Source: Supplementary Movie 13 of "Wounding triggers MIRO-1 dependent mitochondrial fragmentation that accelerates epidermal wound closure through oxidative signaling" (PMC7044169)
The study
The authors wound the epidermis of living young adult C. elegans with a laser or a needle, film the mitochondria, and test what calcium and several mitochondrial proteins do in the response.

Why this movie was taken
It belongs to a test of whether treatment with ionomycin, a calcium ionophore used to raise cytosolic calcium, alters the mitochondrial response to wounding. Top panel: DMSO control; bottom panel: ionomycin (the related experiment used 2.5 µM for 1 h). White signal is epidermal mitochondria, probably a matrix-targeted fluorescent protein; the exact marker is not stated. The related experiment used wild type, gtl-2 (calcium channel) mutants and miro-1 (mitochondrial Rho GTPase) mutants; the panels do not say which genotype is shown. The wound is probably made by laser during filming; its exact time is not stated. The clock runs from 00:00 to 02:08, read as min:s, about 2 s per frame over 65 frames. The scale bar is unlabelled; most other movies in the paper use 10 µm.

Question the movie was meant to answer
How do epidermal mitochondria look before and after wounding, when and where do they change, if at all, and does this differ between DMSO and ionomycin?

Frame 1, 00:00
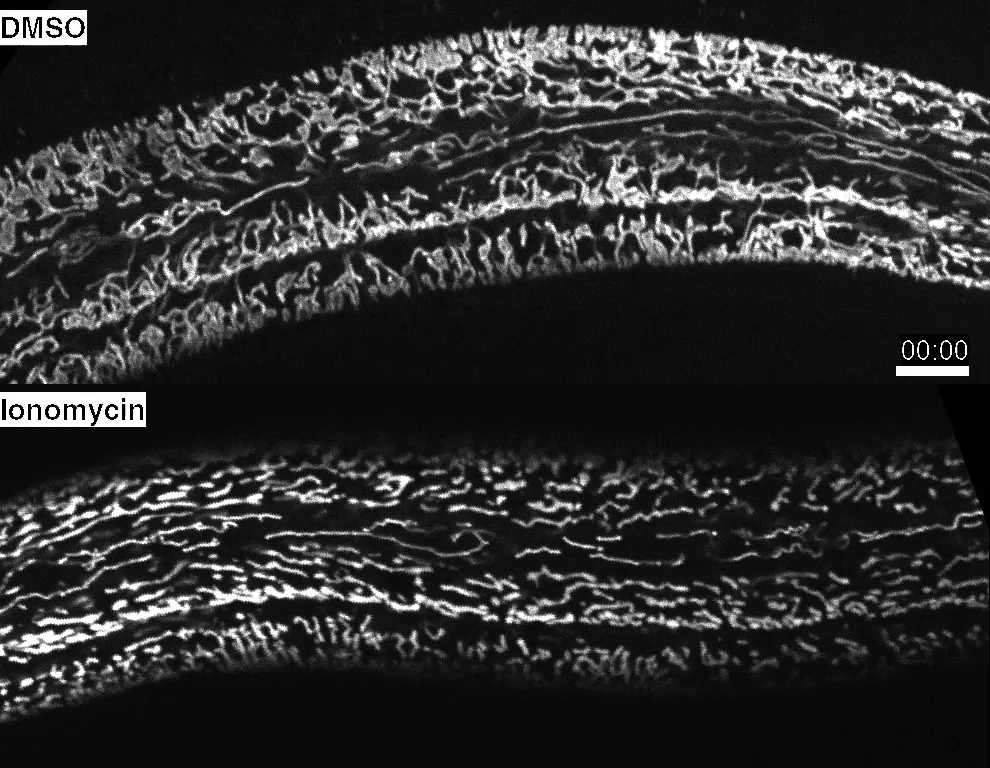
The tissue is the adult worm's epidermis, mostly one large syncytium, hyp7, which secretes the cuticle and seals the body. Its mitochondria share a continuous cytoplasm, so a local injury can signal to organelles far away without crossing a cell border. Mitochondrial shape reflects a balance of fusion and fission, with microtubules and motors helping to set position. Wounding this epidermis is known to raise cytosolic calcium and to fragment mitochondria; that fragmentation needs calcium and the calcium-sensing GTPase MIRO-1, but not the fission protein DRP-1 (PMC7855202). The experiment asks whether raising calcium with ionomycin changes what mitochondria do when the epidermis is injured.

No wound is evident in either animal, so this is probably the baseline. In DMSO, mitochondria form long, branched, joined tubules: a mesh on one flank, long threads along the body axis, and comb-like transverse tubules toward the other edge, probably where the epidermis thins over muscle. In the ionomycin animal, most mitochondria are shorter, more separate rods with about half as many junctions per unit length, though some long axial threads remain. That fits calcium-driven remodelling or reduced fusion before injury, probably from pretreatment. However, these are single animals of unstated genotype, and body region or focal depth may contribute. The organelles are not all rounded or swollen, which argues against general mitochondrial collapse.

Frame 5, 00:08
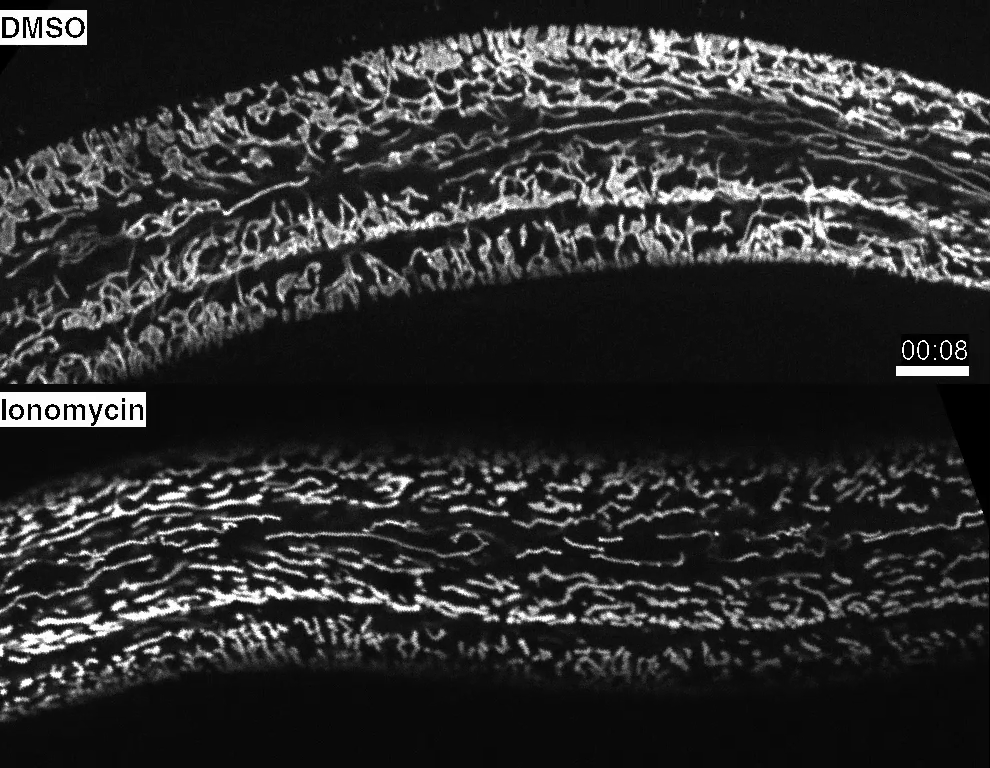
Both epidermises remain at what looks like an uninjured steady state. Over these 8 seconds, the DMSO animal keeps its joined mesh, long axial threads and transverse tubules, while the ionomycin animal keeps almost the same set of short rods and long threads. No front of fragmentation or local loss of mitochondria appears in either animal, so there is still no sign of a wound response.

This stability suggests that the shorter mitochondria under ionomycin were established before filming, rather than being cut up now. It does not show that fission and fusion have stopped: individual events can be sparse, and slow turnover would be hard to detect in 8 seconds. Nor can the lack of movement be assigned to calcium-dependent arrest through Miro, because the DMSO network is just as still. Most of these organelles are probably held in place by the cytoskeleton and by their own connections.

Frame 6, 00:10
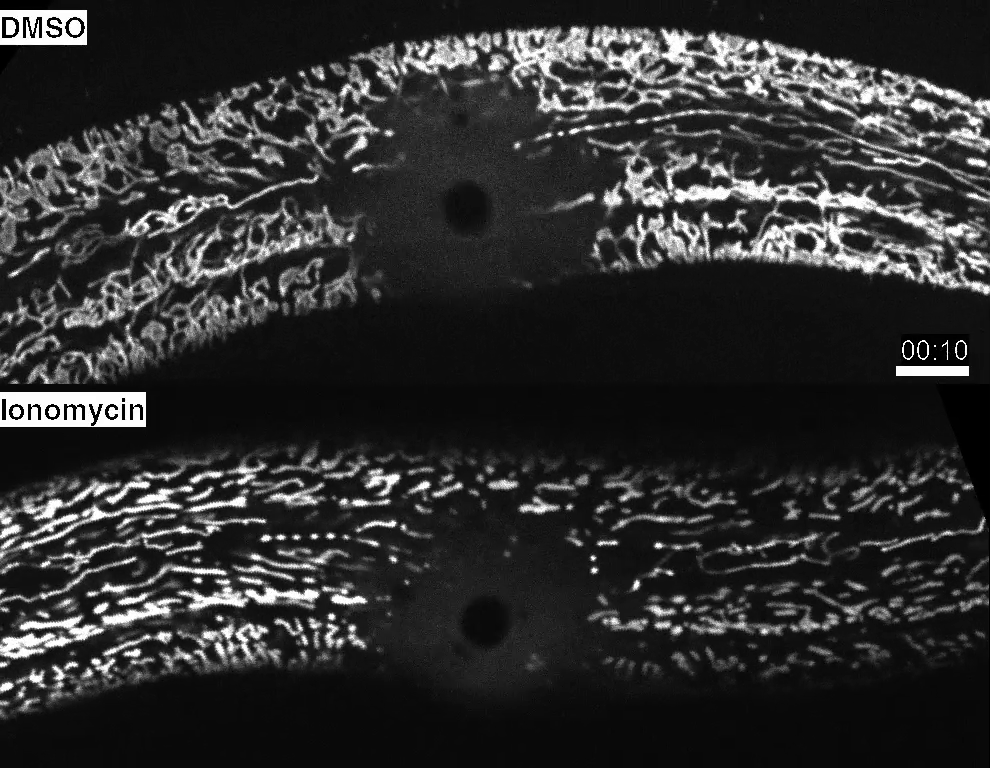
Both epidermises have now been wounded, between 00:08 and 00:10, and the nearest mitochondria are already changing. Each animal has a round dark spot, probably a laser-made cavity or bubble, inside a much wider zone where nearly all distinct mitochondria are gone. That zone holds a diffuse haze, brighter than the earlier gaps between tubules. Bleaching alone would darken it, so ruptured or permeabilised mitochondria have probably spilled matrix protein into the cytoplasm; defocus from displaced tissue could contribute. The two sides of the wound have also been pushed or pulled apart, by roughly 5 µm in ionomycin and 1–2 µm in DMSO if the bar is 10 µm and fits both panels, so part of the cleared width is displaced tissue.

At the margin, the long axial thread in DMSO has become a string of beads toward the wound while remaining smooth farther away. Ionomycin mitochondria bead there too, so pretreatment does not prevent this immediate response. Such rapid pearling fits a calcium, osmotic or tension shock squeezing the tubules; the beads may still be connected, so fission is not proven. Distant mitochondria keep their prior shapes, so the response is local so far.

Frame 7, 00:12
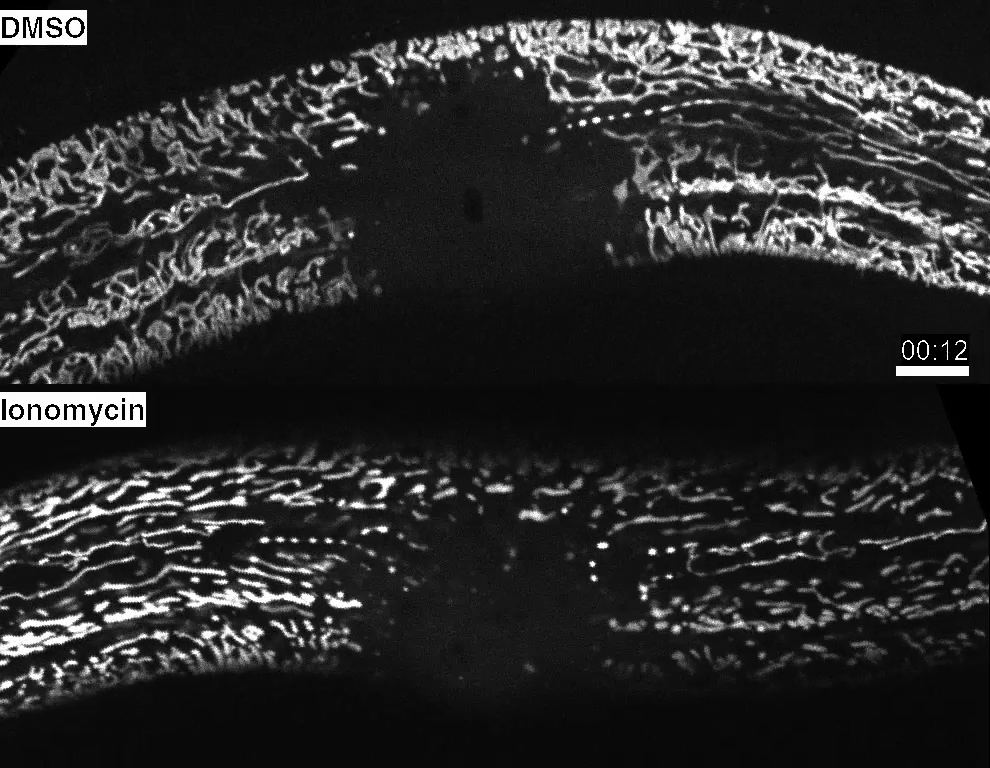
In both epidermises the local mitochondrial damage is spreading outward over 2 seconds, while the initial wound disturbance settles. In DMSO, tubules at the edge of the cleared zone have faded or vanished, including the nearest transverse loops: on one side that edge retreats by about a scale-bar length while the tissue behind it barely moves along the body. Those mitochondria are probably losing matrix contents, though defocus could contribute. The axial thread's beads are rounder, with clear dark gaps, and beading reaches farther from the wound. Ionomycin mitochondria do much the same, a thread beyond the wound now being widely spaced dots. Narrowing therefore continues after the hit, as a spreading calcium or osmotic signal would allow, but very thin connections could persist, so completed fission remains unproven.

The dark round spot has shrunk to a slit in DMSO and almost disappeared in ionomycin, so it was a short-lived bubble or cavity, not a lasting hole. The haze has dimmed too, probably as released matrix protein spread through the syncytium or escaped. Distant networks still keep their prewound shapes.

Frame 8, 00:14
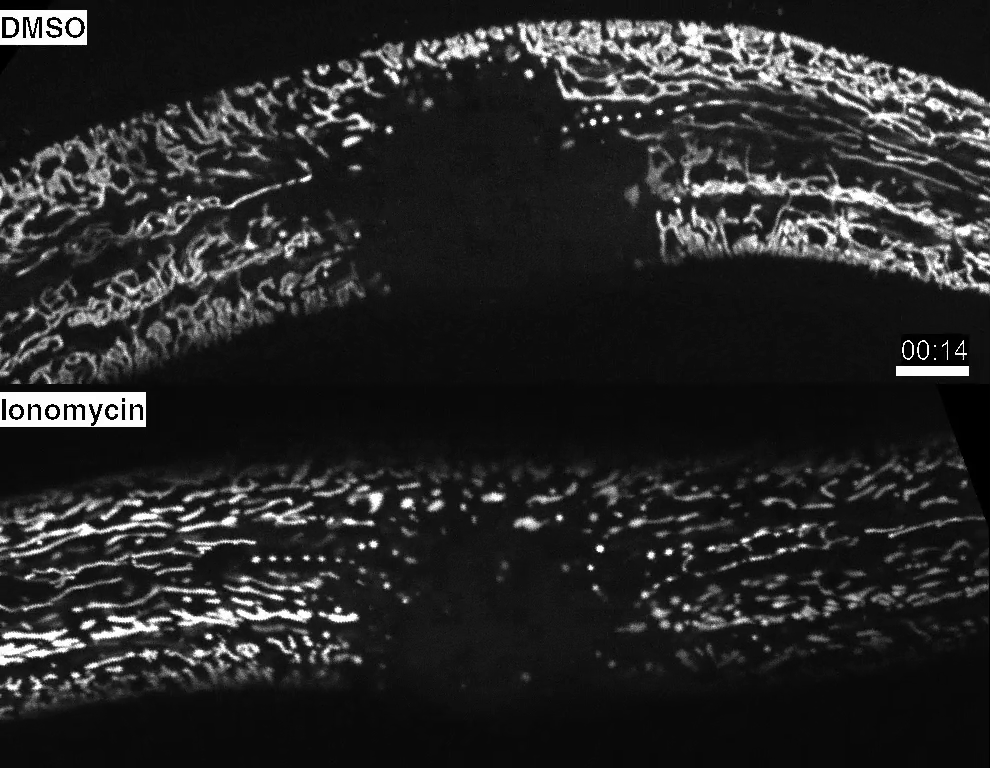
The mitochondrial response is now running outward along thin axial threads, while the damaged zone itself is settling. In the ionomycin epidermis, two long threads on one side that were mostly smooth 2 seconds ago have become rows of swellings well beyond the cleared zone. Many segments narrowed almost together, which fits a fast-moving calcium or osmotic signal acting on intact tubules better than direct laser damage. DMSO shows a smaller extension: its beaded thread constricts farther along, and the end of a thread on the opposite side is starting to bead.

Distance alone does not decide which mitochondria respond. On the other side of the ionomycin wound, thicker rods and some thin threads stay smooth even closer to the injury, so local cytoplasm, attachments or tubule calibre probably matter. Ionomycin may widen the responsive region, but one asymmetric animal cannot establish that.

Both animals also shift here by 2–3 µm (taking the bar as 10 µm), the ionomycin animal bending sideways on one side of its wound, probably a muscle contraction; the beads ride along with the tissue. The cleared zones have not refilled with mitochondria, and their haze is fading slowly in both, consistent with released matrix protein dispersing.

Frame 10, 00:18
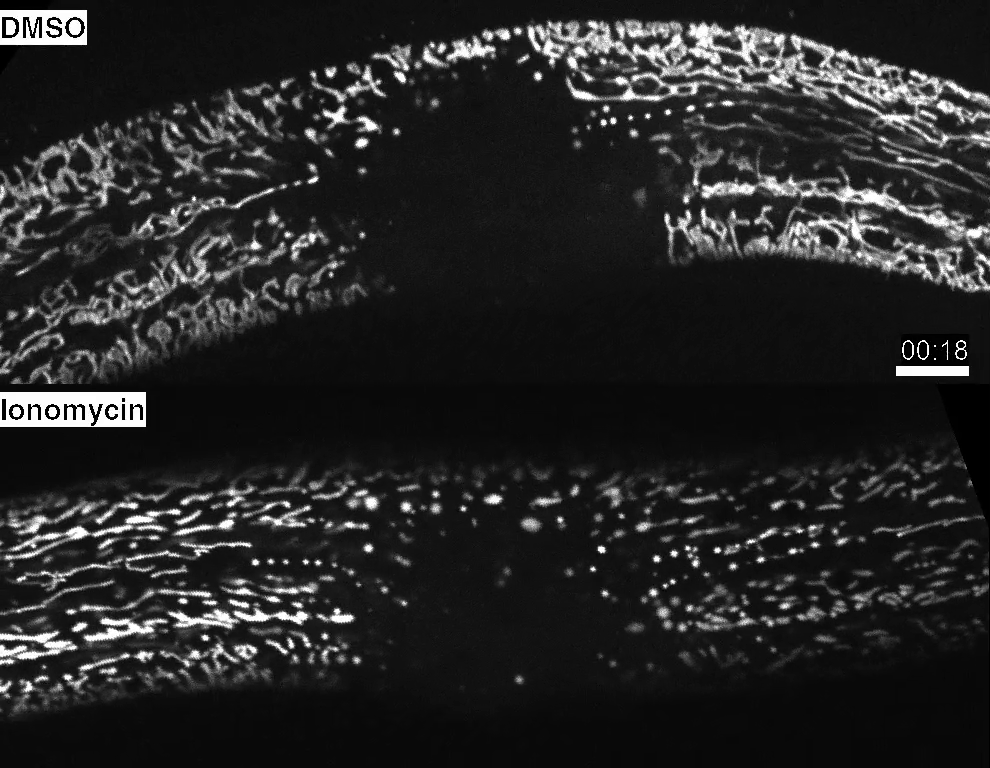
The mitochondrial response is shifting from fast outward spread to rounding of organelles near the wound. In the ionomycin epidermis, irregular and elongated mitochondria beside the cleared zone become compact spheres over 4 seconds, and the beaded threads resolve into more widely separated dots. Thicker rods at the margin are now shortening and pinching too, so my earlier contrast needs softening: calibre or attachment may delay the change rather than prevent it. Swelling, or membrane tension after loss of cytoskeletal support, could round them this quickly. Fragmentation in this wounded epidermis does not need DRP-1 (PMC7855202), so the usual fission machine need not be cutting here, and thin links between dots may go unseen.

In DMSO, some rods at the margin also become blobs, and beading creeps only slightly farther along the thin threads. Beside the wound, already hazy, swollen-looking loops fade further while neighbouring tubules stay sharp, suggesting delayed matrix leakage in damaged organelles, though defocus could contribute. The mesh farther away remains joined, so extensive rounding is more evident under ionomycin, where mitochondria began shorter.

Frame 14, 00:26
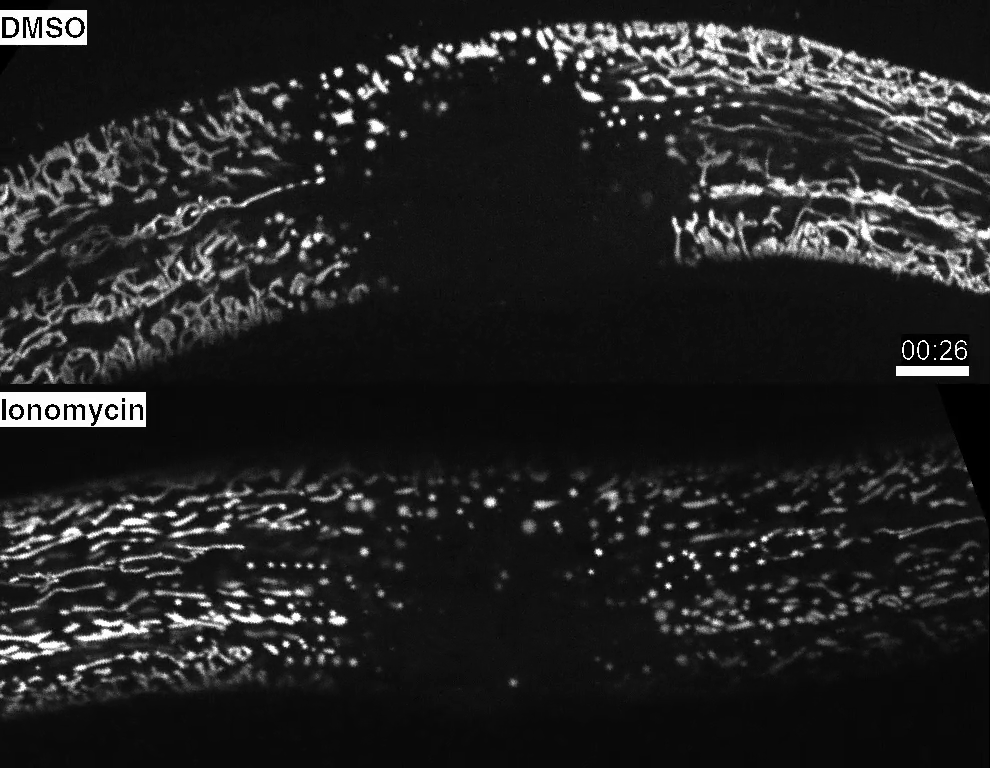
The DMSO epidermis is now catching up, as thick, joined mitochondria at its wound margin break into compact bodies over 8 seconds. Along one flank, branched tubules on both sides of the cleared zone shrink into spheres and knobbly blobs, and a looped tubule beside the wound thins between swellings until its parts look separate. This weakens my 00:18 contrast: ionomycin may hasten rounding, but joined control networks also round, probably more slowly because their branches must first narrow or be cut. Since fragmentation here does not need DRP-1 but does need calcium and MIRO-1 (PMC7855202), a calcium-triggered change in how mitochondria are held, with tension and swelling doing the shaping, is a likelier route than classical fission.

In ionomycin, marginal rods on both sides of the wound keep shortening into dots, while several hazy blobs in the damaged zone fade, probably still leaking matrix protein.

The response remains patchy. In DMSO, transverse tubules abutting the cleared zone stay intact, perhaps through firmer anchoring or weaker local calcium. Beads largely keep their places, and neither zone refills, so mitochondria are reshaping in place, not visibly moving to the wound.

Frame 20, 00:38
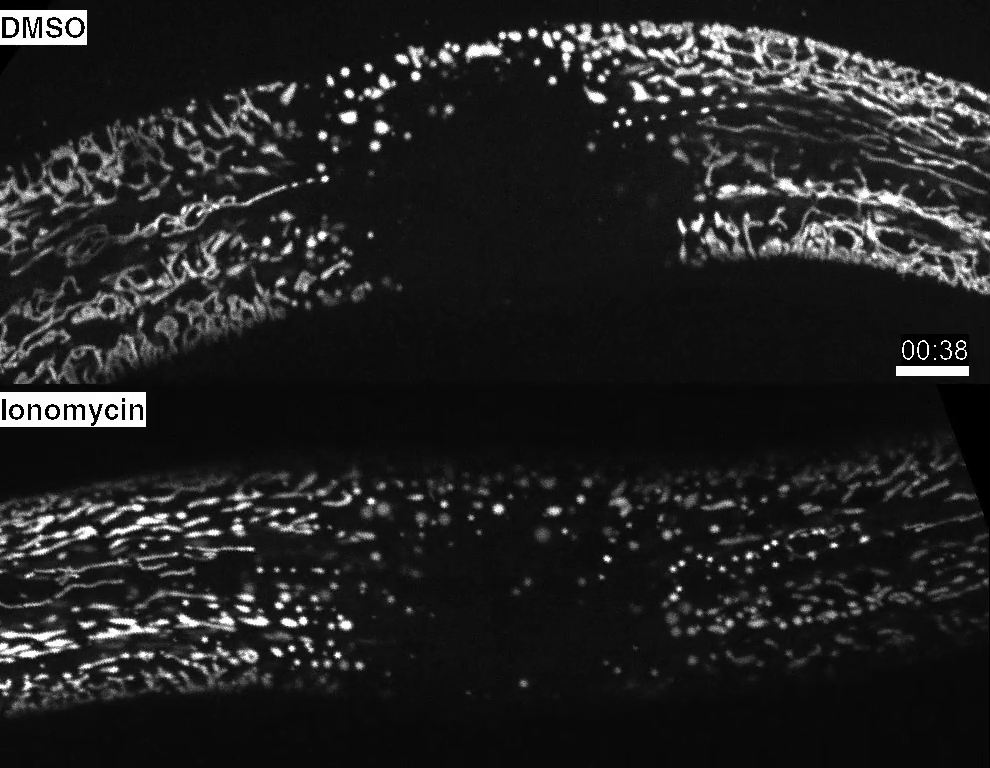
Mitochondrial remodelling has entered a slower phase, in which thicker organelles near the wound shorten and separate while the outward run along thin threads has nearly stalled. In the ionomycin epidermis, thick axial strands at the margin gradually resolve into plump ovals and dots, and the change reaches farther from the wound. Thin threads just beyond the dotted row stay smooth, so a uniform signal that simply constricts the thinnest tubules first cannot explain the pattern; local attachment or calcium may matter more. The animal also shifts back and forth along its axis in small steps, carrying both wound margins together, so this is body movement rather than closure.

In DMSO, knobbly bodies along the flank become rounder and more separate. The nearest transverse tubule has also broken into beads, so those I called intact at 00:26 were partly just delayed. This slow, piecemeal separation looks more like cutting than the first pearling did, but DRP-1 is dispensable for fragmentation in this tissue (PMC7855202), so swelling, membrane tension or MIRO-1-dependent loss of anchorage are better candidates.

Existing bead rows do not rejoin into tubules, and the distant DMSO mesh stays connected. The early beading was therefore not a brief squeeze that relaxed within seconds.

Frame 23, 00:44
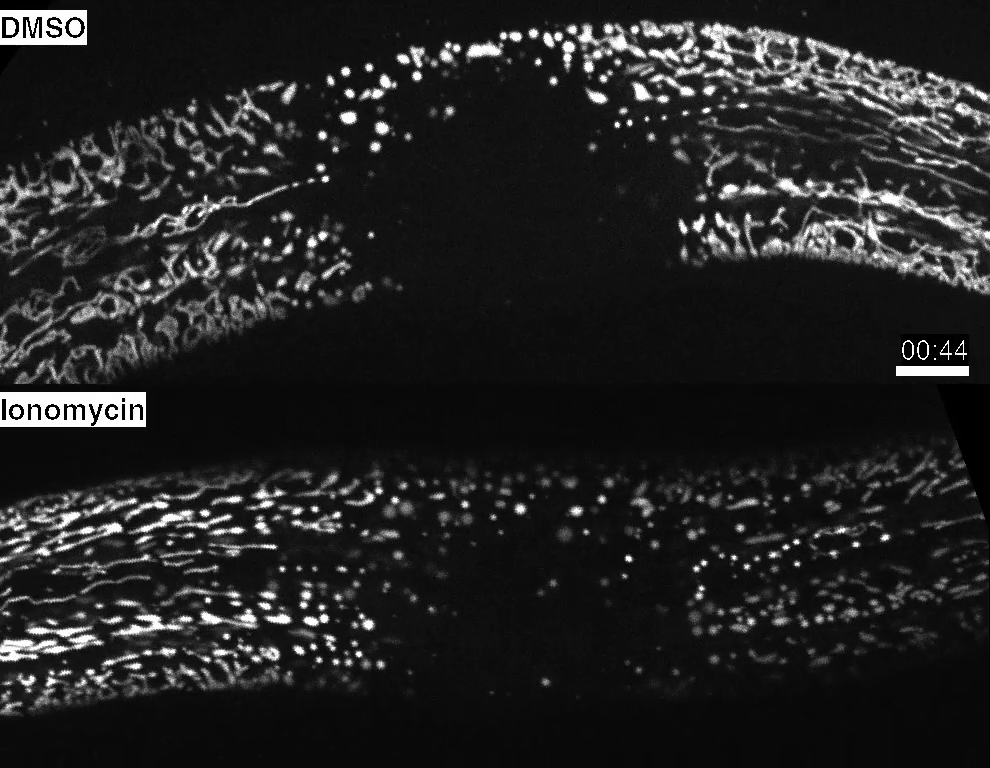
Mitochondrial remodelling has nearly paused in both epidermises over these 6 seconds. In DMSO, the rounded bodies on the flank, the bead rows and the joined distant mesh keep almost the same shapes, and a few faint blobs in the damaged zone may be dimming slightly.

The ionomycin animal keeps sliding along its body axis, by about 3 µm in all (taking the bar as 10 µm) with the largest step between 00:40 and 00:42, probably through muscle contraction or slippage in the mount. Mitochondria on both sides of the wound and the dots inside it moved together by about the same distance, so this is not transport toward the injury. The cleared zone did not narrow, giving no sign of closure at this stage. Bead rows kept their order and spacing through the movement, so the dots are probably held by cytoskeleton, crowded cytoplasm or fine residual links, though such a gentle shift barely tests this. The smooth threads just beyond the dots also persist, so the boundary of the response is holding.

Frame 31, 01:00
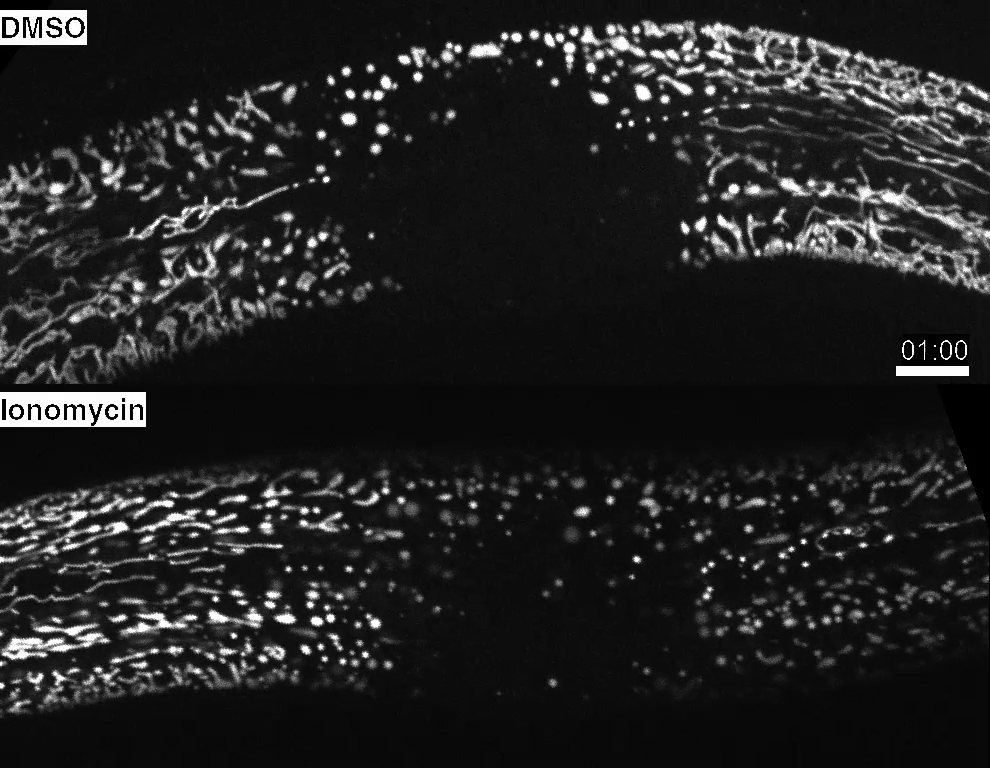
The slow phase of remodelling is continuing in both epidermises, so the near-pause at 00:44 was mostly too short a window to see gradual change. In DMSO, the network on one side of the wound is loosening farther out: branched tubules shorten into thick pieces, blobs and curled or ring-like forms, while joined tubules persist deeper in the tissue. On the other side, marginal rods and an axial strand become plumper and more separate, but the distant mesh holds. Curling could mean that tubules are losing tension or cytoskeletal attachment as well as being cut, though a small focus change could exaggerate it.

In ionomycin, thick strands keep shortening into ovals and dots, while smooth thin threads persist beside established bead rows. The animal is still drifting slightly, with both wound margins moving the same way, so this is not closure. Neither cleared zone refills, and the bead rows have not rejoined, as expected if fusion is not yet restoring the network.

